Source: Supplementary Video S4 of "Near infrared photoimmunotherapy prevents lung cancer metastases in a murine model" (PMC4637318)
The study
The authors test near-infrared photoimmunotherapy, in which an antibody carrying a light-activated dye binds target cells that are then exposed to near-infrared light, in 2D cultures, 3D spheroids and a mouse lung metastasis model.

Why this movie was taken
It shows the treatment in 3D culture. One spheroid of mouse 3T3 fibroblasts expressing HER2, luciferase and GFP (3T3/HER2-luc-GFP), treated with tra-IR700 (the anti-HER2 antibody trastuzumab linked to the dye IR700), is irradiated with near-infrared light (2 J/cm2) during filming. The greyscale signal is propidium iodide (PI), a red dye that stains cells with ruptured membranes. Single panel; the first frame looks like transmitted light rather than fluorescence, which the paper does not explain. Flashing light marks the irradiation. A companion video shows DIC. Stated timing: 5 s intervals, 25 min in total (277 frames at 5 s would be about 23 min). No clock or scale bar.

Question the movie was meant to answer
Do PI staining and the shape or size of the spheroid change around the light exposure, and if so when and where?

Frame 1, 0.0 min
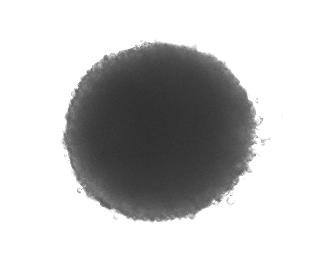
The fibroblasts have built a compact, multilayered tissue: 3T3 cells held together by cell-cell adhesion and probably by matrix they secrete themselves. Each carries HER2 on its plasma membrane, which trastuzumab binds, so tra-IR700 should sit on the cell surface, with some probably internalised. Antibodies generally enter spheroids from outside, so the outer layers may carry more conjugate than the core, depending on incubation time. The conjugate alone should leave membranes largely intact. In other work, near-infrared light makes IR700 shed its water-soluble ligands and aggregate with its antibody-antigen complex, stressing the membrane; reactive oxygen may contribute. Water then enters, cells swell and burst, and PI reaches their nucleic acids and brightens. The experiment asks whether this happens in packed tissue, and how deep and how fast.

For now the spheroid is cohesive, slightly oval, with a continuous, finely bumpy margin where individual surface cells bulge out. A few rounded cells or fragments lie loose beside it, probably ordinary shedding. The centre is dark because this frame looks like transmitted light blocked by thick tissue, so it shows neither a necrotic core nor absence of PI. It gives a starting outline, but membrane integrity cannot yet be judged.

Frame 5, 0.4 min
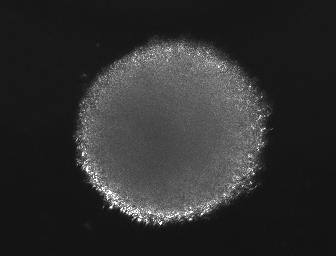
The spheroid has just come under near-infrared light, after a short baseline in which its cells excluded PI. Once imaging switches to fluorescence, from about 0.1 to 0.3 min, the whole tissue stays almost as dark as the medium, with no stained rim cells. Bound tra-IR700 alone has therefore left nearly all visible membranes intact, and handling has left few dead cells in view.

At 0.4 min the tissue lights up everywhere within one frame. That is too sudden for PI to enter cells and bind nucleic acids, and the fine grain looks like laser speckle, so this is most likely the treatment light scattered by the cells. A companion film of one such cell likewise shows the cell and its surroundings lit for two frames and then dark again. The bright rim is thus not a layer of dead cells, and the arc that shines most may simply scatter or receive most light. IR700 on HER2-bearing membranes should now be absorbing light and beginning to damage them, which this view cannot show. The outline keeps roughly its starting size and oval form.

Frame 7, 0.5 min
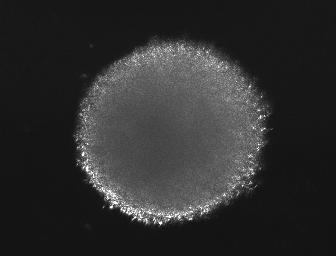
The cells are still being irradiated, and the tissue shows no mechanical response yet. Over these few seconds the outline, rim thickness and oval form stay the same. The scattered light neither strengthens nor spreads inward, as expected for a steady beam and not for a wave of membrane rupture. Light leaves the whole spheroid, centre included, so near-infrared light probably penetrates packed tissue to some depth, but scattering hides what dose each layer absorbs.

The finest bright points change from frame to frame without a trend, unlike nuclei holding bound PI, which should stay put. They fit coherent speckle and do not mark dead cells. One lower arc of the rim remains brightest. It may face the beam more directly or have a rougher surface, and if it receives more light its cells could fail earlier. PI entry cannot be judged while this light floods the view. A faint speck beside the spheroid drifts while the tissue stays put, probably a loose cell or fragment carried by the medium and visible because it scatters light.

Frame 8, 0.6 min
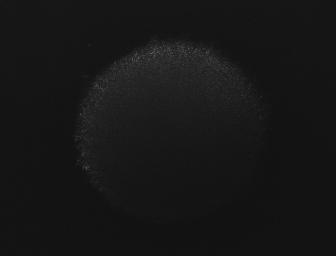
The cells probably have not changed; the near-infrared light reaching them has briefly faltered. Scattered light drops across rim and core together within one frame, almost vanishing along the arc that was brightest, while the opposite rim stays faintly visible. Membranes that had ruptured would add PI signal over seconds to minutes, and dead cells could not lose bound dye this fast. The loss grades smoothly across the spheroid and ignores tissue layers, as if the light went off partway through the camera's exposure. It may be a gap between pulses, or a change in the beam.

For the cells this would mean a pause of a few seconds in the dose. Any damage already done by IR700 at their membranes should persist through it, but nothing here reports it. With so little scattered light left, no bright PI-positive cells show through, so any membrane failure so far is too slight or too recent to detect. The part of the outline that can be traced matches the earlier size and form, with no sign of swelling, collapse or shedding.

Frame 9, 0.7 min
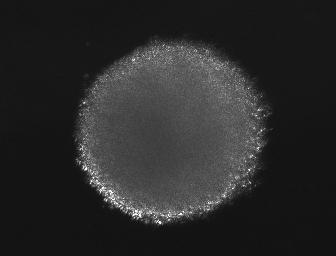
The cells receive near-infrared light again after a dim interval of only a few seconds. Rim and core relight together, slightly weaker than before, which fits a brief break in the beam and not any release and rebinding of PI. The irradiation has now been visible for roughly 20 s, so IR700 on the membranes has had time to react, and the consequences for the cells should follow with some delay. In other work, 3T3/HER2 cells given a short exposure swelled first and ruptured about two and a half minutes later (PMC5732807).

No such response can be seen yet. The same lower arc scatters most light, which describes the illumination or the surface and not leaky cells. No front moves inward from the rim, but PI could not be distinguished under this light. Size and oval form match the earlier lit views, so there is no measurable swelling. Small clusters jut from one flank, where loose cells already lay before exposure, so they are probably loosely attached surface cells and not newly shed ones.

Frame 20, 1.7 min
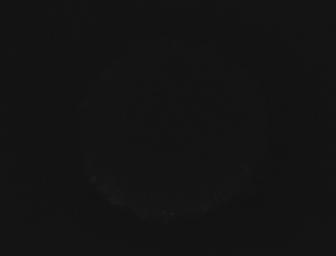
The light has gone off, and the first faint sign of membrane failure is appearing in surface cells. From about 0.8 min the spheroid returns to the near-darkness it had before exposure, so even after roughly 20 s of irradiation most visible cells still exclude PI. This is a true low-PI view and not a loss of detection, because signal then begins to build in place. A weak glow along the lower rim becomes detectable at about 1.3–1.5 min, and by 1.7 min a few barely visible spots sit within it.

The half-minute or more between the end of the light and this signal fits damage that must develop before PI enters and binds nucleic acids in detectable amounts. Swelling that comes before rupture is one likely cause of the delay, and slow dye entry through small lesions is another. The first spots lie along the arc that scattered most light during exposure. A higher light dose there could explain this, though antibody access could too. The core stays dark, and the faint rim traces the earlier oval without swelling or collapse.

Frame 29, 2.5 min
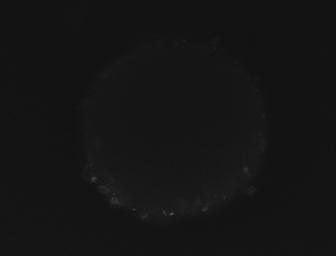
Surface cells are now taking up PI, most probably because their membranes are failing after the light exposure. Over about 50 s the signal climbs steadily in the same discrete spots along the lower rim, from a few barely visible points to about sixteen. Fainter spots then emerge around the rest of the rim, while the medium changes little. The gradual climb, starting from an almost unstained spheroid, fits dye entry and binding to nucleic acids, though a slow drift in gain could contribute slightly to the diffuse part.

The timing fits other work, in which 3T3/HER2 cells swell and rupture within about two to three minutes of exposure (PMC5732807). The first cells lie along the arc that shone brightest under the treatment light, as if more light there brought earlier failure, but this is a guess from position alone. The rim may lead because its cells meet antibody and PI first. Haze spreading inward from the arc could be deeper staining or scattered light. Size and oval form hold, so any swelling of single cells has not yet enlarged the spheroid.

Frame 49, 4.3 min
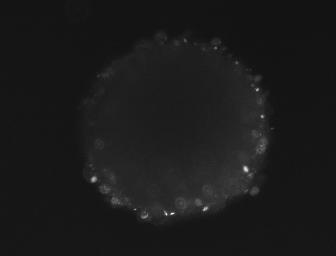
Membrane failure is spreading through the outer cell layer, and its lead passes from the lower rim to one adjoining flank. The spots that led at 2.5 min brighten strongly in place, and cells around the rest of the rim become distinct, making nearly five times as many stained points. By 4.3 min the adjoining flank is the brightest part, although it scattered no more light than average during exposure, so brightness under the treatment light does not predict where damage concentrates. Neighbouring cells brighten unevenly, which a common gain change would not readily do, so PI is more likely entering each cell on its own schedule.

The compact bright points are probably nuclei or condensed remnants. Larger, dimmer round bodies also bulge from the margin. These could be swollen, leaky cells or blebs, since in the companion film of a single cell PI faintly fills a swelling at its end, but out-of-focus nuclei also blur into rings. The core gains haze roughly in step with the rim and without discrete stained cells, as scattered light would, so deep killing is not shown. Size and oval form hold.

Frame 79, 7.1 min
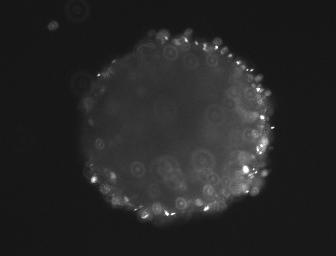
Cells across the spheroid's surface, not only at its visible edge, are probably now losing membrane integrity. PI rises steadily for nearly three minutes: early leaders stay bright, many neighbours along the most affected arc and the top join them, and the opposite flank lags. This staggered recruitment fits cells crossing a rupture threshold at different times, perhaps with differing conjugate or light dose, though dye access could also set the delay.

Faint concentric rings emerge well inside the margin and brighten in place without widening. They are probably stained nuclei above or below focus, so I now favour blur over the swollen cells I suggested at 4.3 min. They may lie on the near or far face of the spheroid, so they do not prove killing in the core, where the growing haze could be scattered light.

The outline barely changes, so packing still holds despite widespread leakage. A PI-positive body in the medium probably drifted in from outside the view; it is not clear evidence of shedding.

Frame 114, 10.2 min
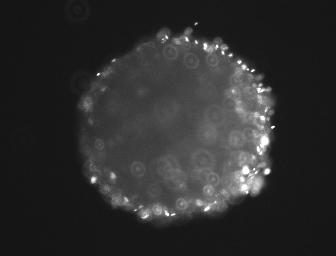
Membrane failure is still spreading, and individual cells now show how quickly it can register. One cell on the margin of the most affected arc goes from a dim round body to a compact bright spot in about a minute and a half. Neighbouring clusters brighten more gradually over the full three minutes. Such uneven timing fits PI reaching nucleic acids as each cell becomes permeable, with dye access setting part of the pace.

Staining also strengthens in patches just inside this arc, so more than the outermost edge is affected, while the opposite flank still lags. In the centre, haze and blurred spots rise in proportion to the rim; overlying surface cells and scattered light could explain these, so core killing remains unproven.

A PI-positive fragment comes into view at the upper margin at about 8.2 min, beside a rounded, protruding cell. It slides past the next protrusion and is clear of the tissue by 10.2 min. The surface has probably shed it, though it could have drifted out from behind. A dim, soft-edged body also becomes visible beyond the upper part of the most affected arc, perhaps a swelling cell or bleb. The spheroid otherwise nearly keeps its size and form.

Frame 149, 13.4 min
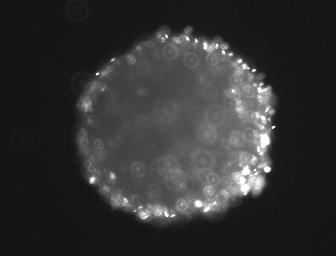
Membrane failure keeps recruiting cells, and the flank that lagged is now joining in. Patches along that flank brighten gradually, and a cell just inside the nearby upper margin, barely detectable before, becomes distinct at about 12 min. On the lower rim, another cell goes from moderate to intense PI within about a minute and then holds. This fits dye entering a newly permeable cell until its nucleic acids near saturation or the detector does. The brightest early leaders have reached the detector's limit, so most of the measurable gain comes from later cells, perhaps those with less conjugate or light. Total staining rises more slowly than before.

One blurred body well inside the margin also brightens in place, but it could lie on the near or far face, so core killing is still unproven.

Stained cells on every side now shift outward, widening the spheroid by a little under 1% over the interval. The shift is small but points outward all round, as expansion would and drift would not, so water entering injured cells is a likely cause. The PI-positive fragment last seen just beyond the upper margin drifts away and leaves the view by about 11.4 min.

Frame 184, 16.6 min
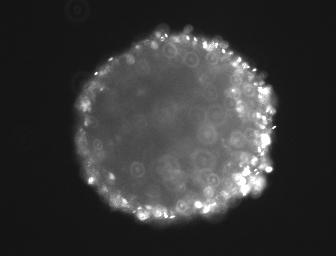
Cells are still losing membrane integrity one by one, and the tissue is probably taking on water as well. Just inside the upper margin, a cell with no clear signal at 13.4 min becomes distinct by about 14.5 min and then brightens only slowly. This abrupt local onset fits a newly permeable membrane and rapid PI binding to nucleic acids. Small points on the late flank also strengthen gradually. Total staining rises at about the same reduced pace as in the previous three minutes, well below the early rate.

PI-positive cells move outward again on all sides, adding just over 1% to the width. Blurred bodies well inside the margin spread apart too, by about two-thirds as much for their distance from the centre. Repetition of this pattern makes swelling credible and argues against drift, and the spread of inner bodies argues against mere loosening of the outermost cells. Water entry through damaged membranes is the likelier cause. The inner bodies may lie on the near or far face, so they do not show that the core itself swells. The core shows only haze and blurred rings, so deep killing remains unproven.

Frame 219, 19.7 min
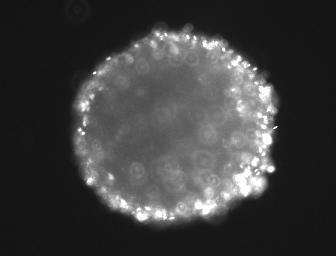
Membranes are still failing in cells that resisted until now, and the overall pace of staining picks up again after the slower stretch from 10 to 17 min. On the late flank, two adjacent PI-positive points begin to brighten at about 17.4 min, are bright by about 18.1 min and near a plateau by 19 min. They could be neighbouring cells rupturing almost together, or two pieces of one dying nucleus; either fits rapid dye binding once a membrane opens. A third point farther up the same flank follows over about two minutes. Near the top, a blurred body brightens over the interval. Fainter round bodies farther inside the upper part of that flank also strengthen. They may lie on the near or far face, so core killing remains unproven.

Stained cells on every side again move outward, adding about 1.5% to the width. Bodies deeper inside spread by about 1%, so the expansion is shared through the visible tissue and is not confined to a loosening rim. This third consecutive step strengthens the case for swelling, probably from water entering leaky cells. The spheroid remains cohesive.

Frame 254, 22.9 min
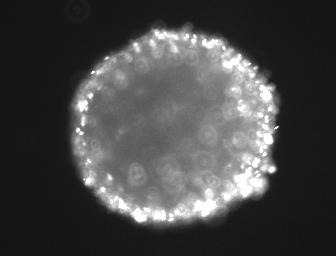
Cells are still crossing the rupture threshold more than 20 minutes after the light went off. On the late flank's lower margin, a modest point sharpens into a compact PI-positive one from about 21.4 min, is bright by 22.4 min and then holds, repeating the fast entry and binding seen before. Cells near the top and along the most affected arc brighten more gradually, and total staining rises faster than in the preceding three minutes.

Well inside the margin, one blurred ring, already beginning to lengthen at about 19.7 min, becomes an oval with two centres by about 21 min. A neighbouring nucleus at another depth has probably begun to stain and overlaps it, because signal climbs steadily beside the old ring; a cell changing shape is less likely. It may lie on either face.

Stained cells on all sides move outward again by about 1.6% of the width, so the accumulated swelling is now close to 6%, and the tissue remains cohesive. PI supports progressive damage to surface layers. Core killing remains unresolved, but haze in the centre is growing more slowly than signal in the rim, which gives no sign of a front moving inward.

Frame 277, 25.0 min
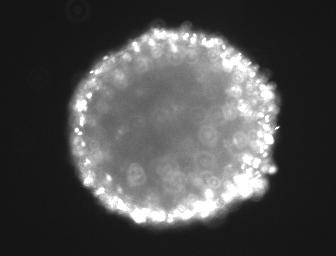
Membrane damage is still progressing, mostly by further PI entry into cells already affected, with only a few joining. Along the lower rim and the most affected arc, dimmer cells brighten gradually between earlier leaders until their signals nearly merge. At the upper margin, one cell brightens abruptly between about 23.8 and 24.9 min. On the late flank, a small point that was still strengthening at 22.9 min levels off by about 24 min. Just inside that flank's upper part, a faint round body emerges at about 24 min, probably a nucleus beginning to stain out of focus. The core gains more haze but falls further behind the rim, so the change fits scattered light from a brightening shell and does not show deep killing.

Stained cells on all sides move outward by roughly another 1% of the width, which brings the swelling since about 5 min to about 7%. Bodies deeper inside also spread, by a little less for their distance from the centre. A cohesive tissue that is still taking up water would behave this way. Neither staining nor swelling has reached a plateau by the last frame.

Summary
Trastuzumab should place IR700 on HER2-bearing membranes. In other work, near-infrared light makes the dye shed ligands and aggregate, damaging the membrane (PMC9523356); water then enters and PI reaches nucleic acids. At 0.0 min the spheroid is cohesive in transmitted light, and at 0.1–0.3 min it shows almost no PI. The bright, grainy views at 0.4–0.7 min, with one dim frame, are most likely the irradiation itself, scattered by the tissue; a companion film of a single cell shows the same dark, lit, dark sequence. They report light and not dead cells.

From 0.8 min the tissue is dark again. A faint lower-rim signal appears at about 1.3–1.5 min, and discrete surface cells are stained by 2.1–2.5 min. By 4.3 min the lead has passed to an adjoining flank. Total staining rises fastest at about 4–7 min, slows between 10 and 17 min, then speeds up as the late flank joins in. By 25.0 min a nearly continuous PI-positive shell surrounds a hazy interior. Stained cells on all sides move apart by about 7% after 5 min, yet the tissue stays cohesive.

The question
Yes for PI at the surface, and largely yes for size. PI is almost absent before the light (0.1–0.3 min) and just after it (0.8–1.2 min), becomes detectable within about a minute of its end, and climbs without a plateau: compare 1.7 and 4.3 min with 16.6 and 25.0 min. It starts in single rim cells and spreads around the surface unevenly. The spheroid keeps its oval form and swells by about 7% in diameter, judged from individual stained cells and not from the glare-prone outline. The swelling is slight before 10 min and then proceeds on all sides at up to about 0.5% per minute; a second spheroid, filmed in DIC after the same treatment, widened by about 2%. Core killing is not shown: central haze gains on the rim only until about 10 min and then falls behind. Without light-only or conjugate-only controls, the movie cannot by itself attribute the damage to conjugate plus light.

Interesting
1. Opposite flanks differ in damage by many minutes (4.3–25.0 min). Light dose, conjugate penetration or local cell state may vary. The earliest stained cells lie on the arc that scattered most treatment light, but the later, stronger arc does not, so surface brightness is a poor guide to damage. The asymmetry is clear, its cause unknown. Rotating spheroids relative to the beam and mapping IR700 beforehand would separate these.

2. Some cells stain abruptly, within about a minute, long after exposure, as at 11–12, 14, 17.4 and 24 min. In other work, isolated 3T3/HER2 cells ruptured about two and a half minutes after a short exposure (PMC5732807). Sublethal lesions may grow until repair fails, or dye access may be delayed. I am moderately confident that late permeabilisation occurs. Tracking each cell's GFP loss alongside PI, with calcium varied to alter membrane repair, would test it.

3. Swelling lags the first staining and is shared by deeper-looking bodies, which spread about two-thirds to nine-tenths as much as the rim for their distance from the centre. Water entry into damaged cells may stretch the tissue while adhesion and matrix retain it. Loosening of rim cells alone fits less well, and drift or tilt would not move every side outward. I am confident of the expansion, less so of the cause. Volumetric imaging with non-IR700 controls and an impermeant osmolyte such as dextran would help, with viability staining of sections to settle core killing.

